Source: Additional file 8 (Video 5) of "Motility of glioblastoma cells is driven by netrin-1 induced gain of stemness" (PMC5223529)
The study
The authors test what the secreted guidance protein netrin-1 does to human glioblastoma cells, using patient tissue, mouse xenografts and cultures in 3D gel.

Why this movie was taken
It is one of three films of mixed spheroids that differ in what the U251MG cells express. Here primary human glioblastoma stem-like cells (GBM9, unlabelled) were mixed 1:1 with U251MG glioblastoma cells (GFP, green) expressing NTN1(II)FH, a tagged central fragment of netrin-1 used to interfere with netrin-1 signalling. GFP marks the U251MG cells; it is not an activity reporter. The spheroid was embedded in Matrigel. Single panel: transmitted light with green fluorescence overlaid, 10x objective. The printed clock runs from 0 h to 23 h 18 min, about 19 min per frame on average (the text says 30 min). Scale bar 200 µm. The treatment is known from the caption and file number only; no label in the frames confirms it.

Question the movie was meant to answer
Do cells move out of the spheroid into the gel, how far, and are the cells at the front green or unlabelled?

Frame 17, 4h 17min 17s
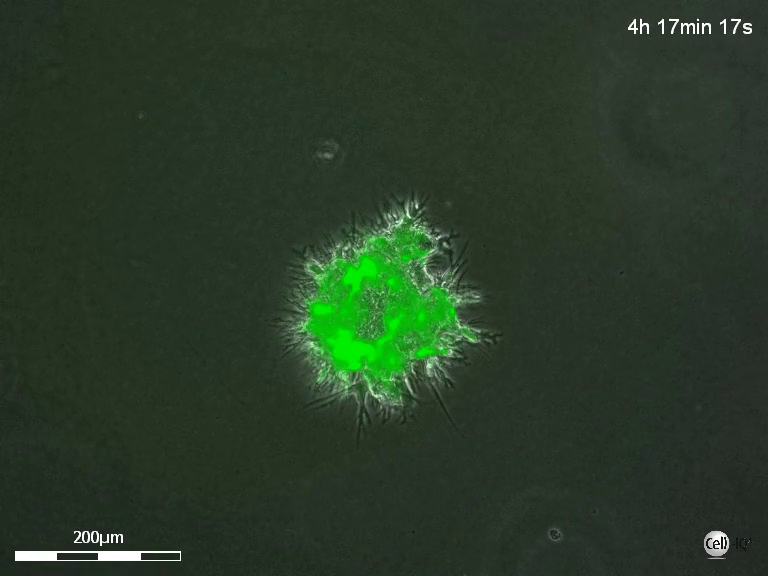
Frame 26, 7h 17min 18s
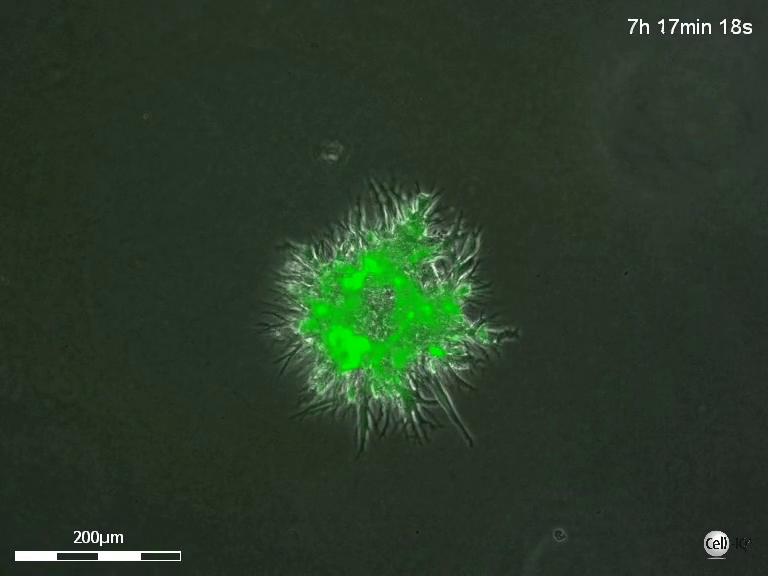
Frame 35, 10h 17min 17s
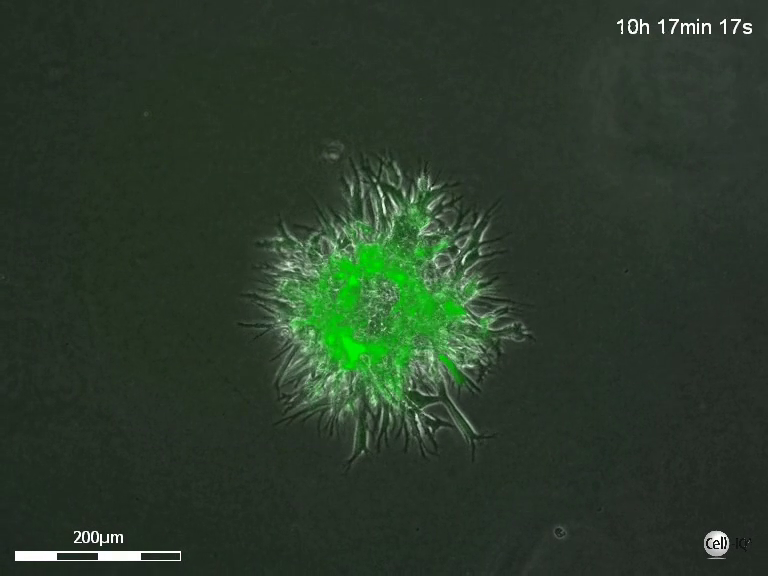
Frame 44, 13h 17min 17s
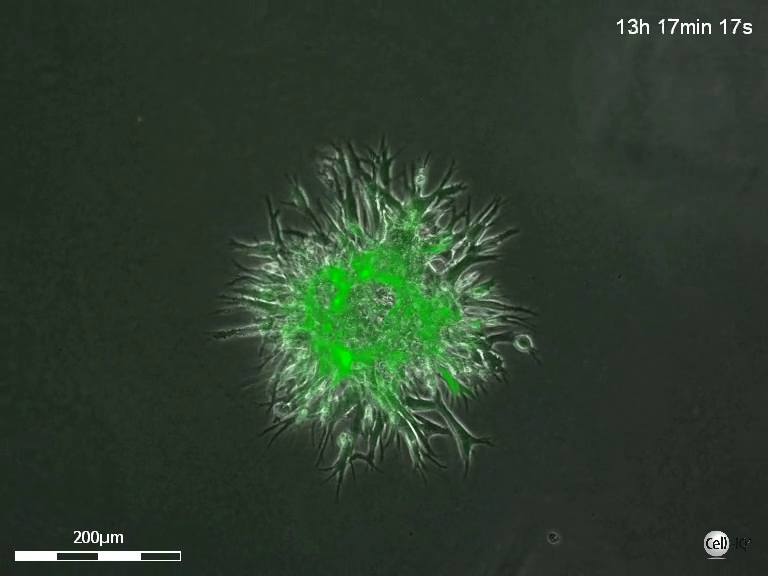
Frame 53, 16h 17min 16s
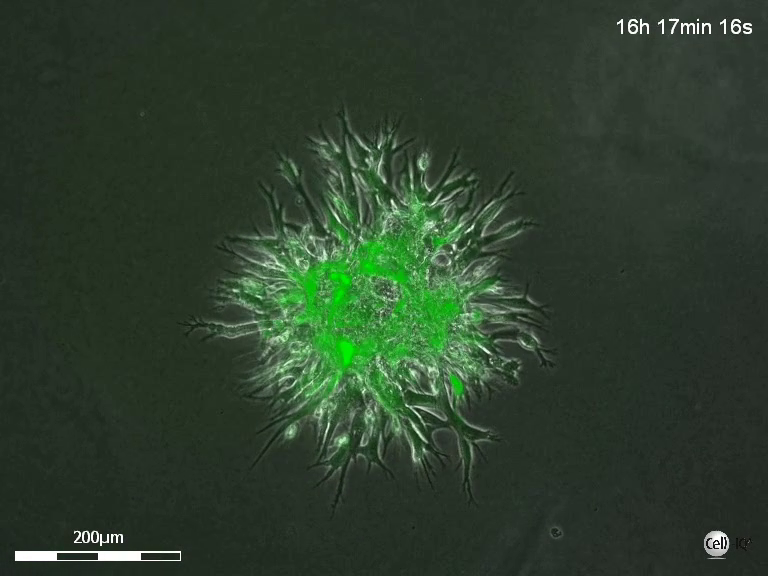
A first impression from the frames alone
A GFP-poor granular centre sits inside a U251MG-rich ring, then shrinks off-centre and disappears. Seen: once the GFP display brightens, the core is not uniform. A GFP-poor granular patch roughly 40-60 µm across is surrounded by strong GFP. It has a fairly sharp edge by about 9-12 h, shrinks to an off-centre spot of roughly 25-30 µm by about 15-17 h, and is hard to find by about 20 h. A real pattern could mean that GBM9 cells had sorted to the middle inside a U251MG shell, or that dying, low-GFP material lay there, and that the core was later remixed or emptied as cells left. In mixed aggregates, adhesion and tension differences can sort cells. The notes treat the core as passive, so rearrangement inside it is new. Caveat: one focal plane in a thick body, with changes in focus and display.

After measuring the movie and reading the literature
Unlabelled centre widens, then contrast fades, in tumour spheroid
In one mixed brain-tumour spheroid a patch poor in green cells was faintly present from the first frame, widened to about 55-60 micrometres, and later lost contrast mainly because the green ring dimmed, not because green signal filled the middle; what the patch consists of is untested.

First, the limits. This is one spheroid. Nothing in the movie labels the GBM9 cells, marks death or resolves depth, and no cell was tracked. What fills the dark centre, and why, is untested.

The dark centre is real, but its history differs from the first reader's account. Measuring the green overlay alone (G minus R), a GFP-poor hole is found in 73 of 73 frames, including 13 of 13 before the display brightens. In frame 1 the centre reads 0.73 of its surroundings, where both companion mixes read above 1. It begins as two small dips and becomes one hole of about 35 µm by frame 13 and 55-59 µm by frames 21-38. The brightening happens at the same frame in all three mixed movies and leaves the hole-to-ring ratio at 0.64 to 0.63. The granularity is transmitted light that the overlay hides elsewhere.

It does not vanish by 20 h: at frame 66 a 40 µm patch remains, and the small off-centre spot is the emptiest part of a larger dim patch. With the display linearised, green in the hole was flat or fell between frames 31 and 69 for 5 of 5 mask choices, while the ring lost 30-40 % and total green did not fall. The fade is therefore mainly a thinning ring, not refilling or bleaching. Against this, the hole's outline did shrink after frame 63, one half may have brightened slightly (63 to 67), and the late hole is shifted from the early one: a frame-63 mask shows the early dip in only 2 of 13 frames.

The layout repeats in 0 of 2 companion mixes. The detector found planted strong dips in both, but undersized moderate ones in the NTN1FH movie, and the control core saturates after frame 13.

The best reading is a layout set before embedding and unmasked as cells spread; active sorting and a dead centre remain open.

The paper prints this spheroid (Fig. 6a, 12 h) with the hole visible but unmentioned. The nearest opened paper, PMC9343607, shows sorting to a shell in breast spheroids over three days; what is left here is one glioma example with a pre-formed pattern.

One caution: green lay near the edge in 16-20 of 36 directions here, against 6-10 and 3 in the companions, so who leads might partly follow who started outside. One spheroid per condition cannot show it.

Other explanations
1. Active sorting after embedding, U251 outward and GBM9 inward (about 18 %). For: hole/ring contrast deepens 0.77->0.40 over frames 1-31 and the hole empties faster than the ring. Against: the pattern is pre-formed, and is in 0 of 2 companion mixes. Tracking is needed to separate it from spreading, and cannot be run on an unresolved core.
2. Dead or low-GFP U251 centre (about 14 %). For: no viability marker exists. Against: texture like neighbouring GFP-poor patches; the control spheroid is brightest centrally. Established knowledge: bodies this small (green core about 140 µm) are usually below necrotic size, though cells dead at dissociation can gather inside.
3. Optics: attenuation, focus drift or display gain (about 8 %). Against: same optics give bright centres in 2 of 2 companions; the hole predates the gain step. Slow focus drift over 0-9 h is not excluded.
4. Late remixing of green cells into the core: not supported; hole GFP did not rise in 5 of 5 masks, frames 31-69. A few cells in the lower-left half cannot be excluded (63->67).

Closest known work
Nearest: PMC9343607 (opened). Mixed 4T1/67NR spheroids go from random to invasive cells at the matrix interface and non-invasive cells in the core before cooperative invasion; needs adhesive matrix, not E-cadherin. Same: shell of one type around another, shell cells lead. Differs: breast cells, 3 days, both types labelled and tracked; here the pattern is present at embedding.
PMC13684131 (opened): cancer-fibroblast spheroids show core, mixed or peripheral layouts depending on tension, cell state and assembly order. Differs: fibroblasts, not invasion.
PMC9424244 (opened): glioblastoma spheroid invasion; the search for core, hollow, mixed or GFP found nothing.
PMC3182204 (opened): netrin and glioma motility (abstract); no match for aggregate, spheroid or sorting.
PMC12923614 (abstract only): glioma-microglia spheroid organization.
Left as new: only one glioma example of a pre-formed GFP-poor centre that empties and then loses contrast by ring thinning. No paper on NTN1(II)FH changing layout in mixed glioma spheroids was found in 7 searches (six of them listed, the seventh not run).

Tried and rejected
Display brightening creating the hole: rejected (13 of 13 frames before the step; ratio unchanged). Display compression creating the flat late hole: rejected after linearising. General bleaching: not supported, total does not fall. Focus jump: only frame 70 onward. Moving-disc null placement: useful at frames 1 and 6, where the main movie minimum lies near the centre, but the grid was only 6 positions at frame 12 and missed the centre, so not used there. Edge-depth rim profile: discarded, mask overshot into the halo. Frame-to-frame texture correlation as a sign of life (hole 0.24-0.72, outer 0.32-0.83): not used, no dead reference. Transmitted-light recovery under strong green failed.

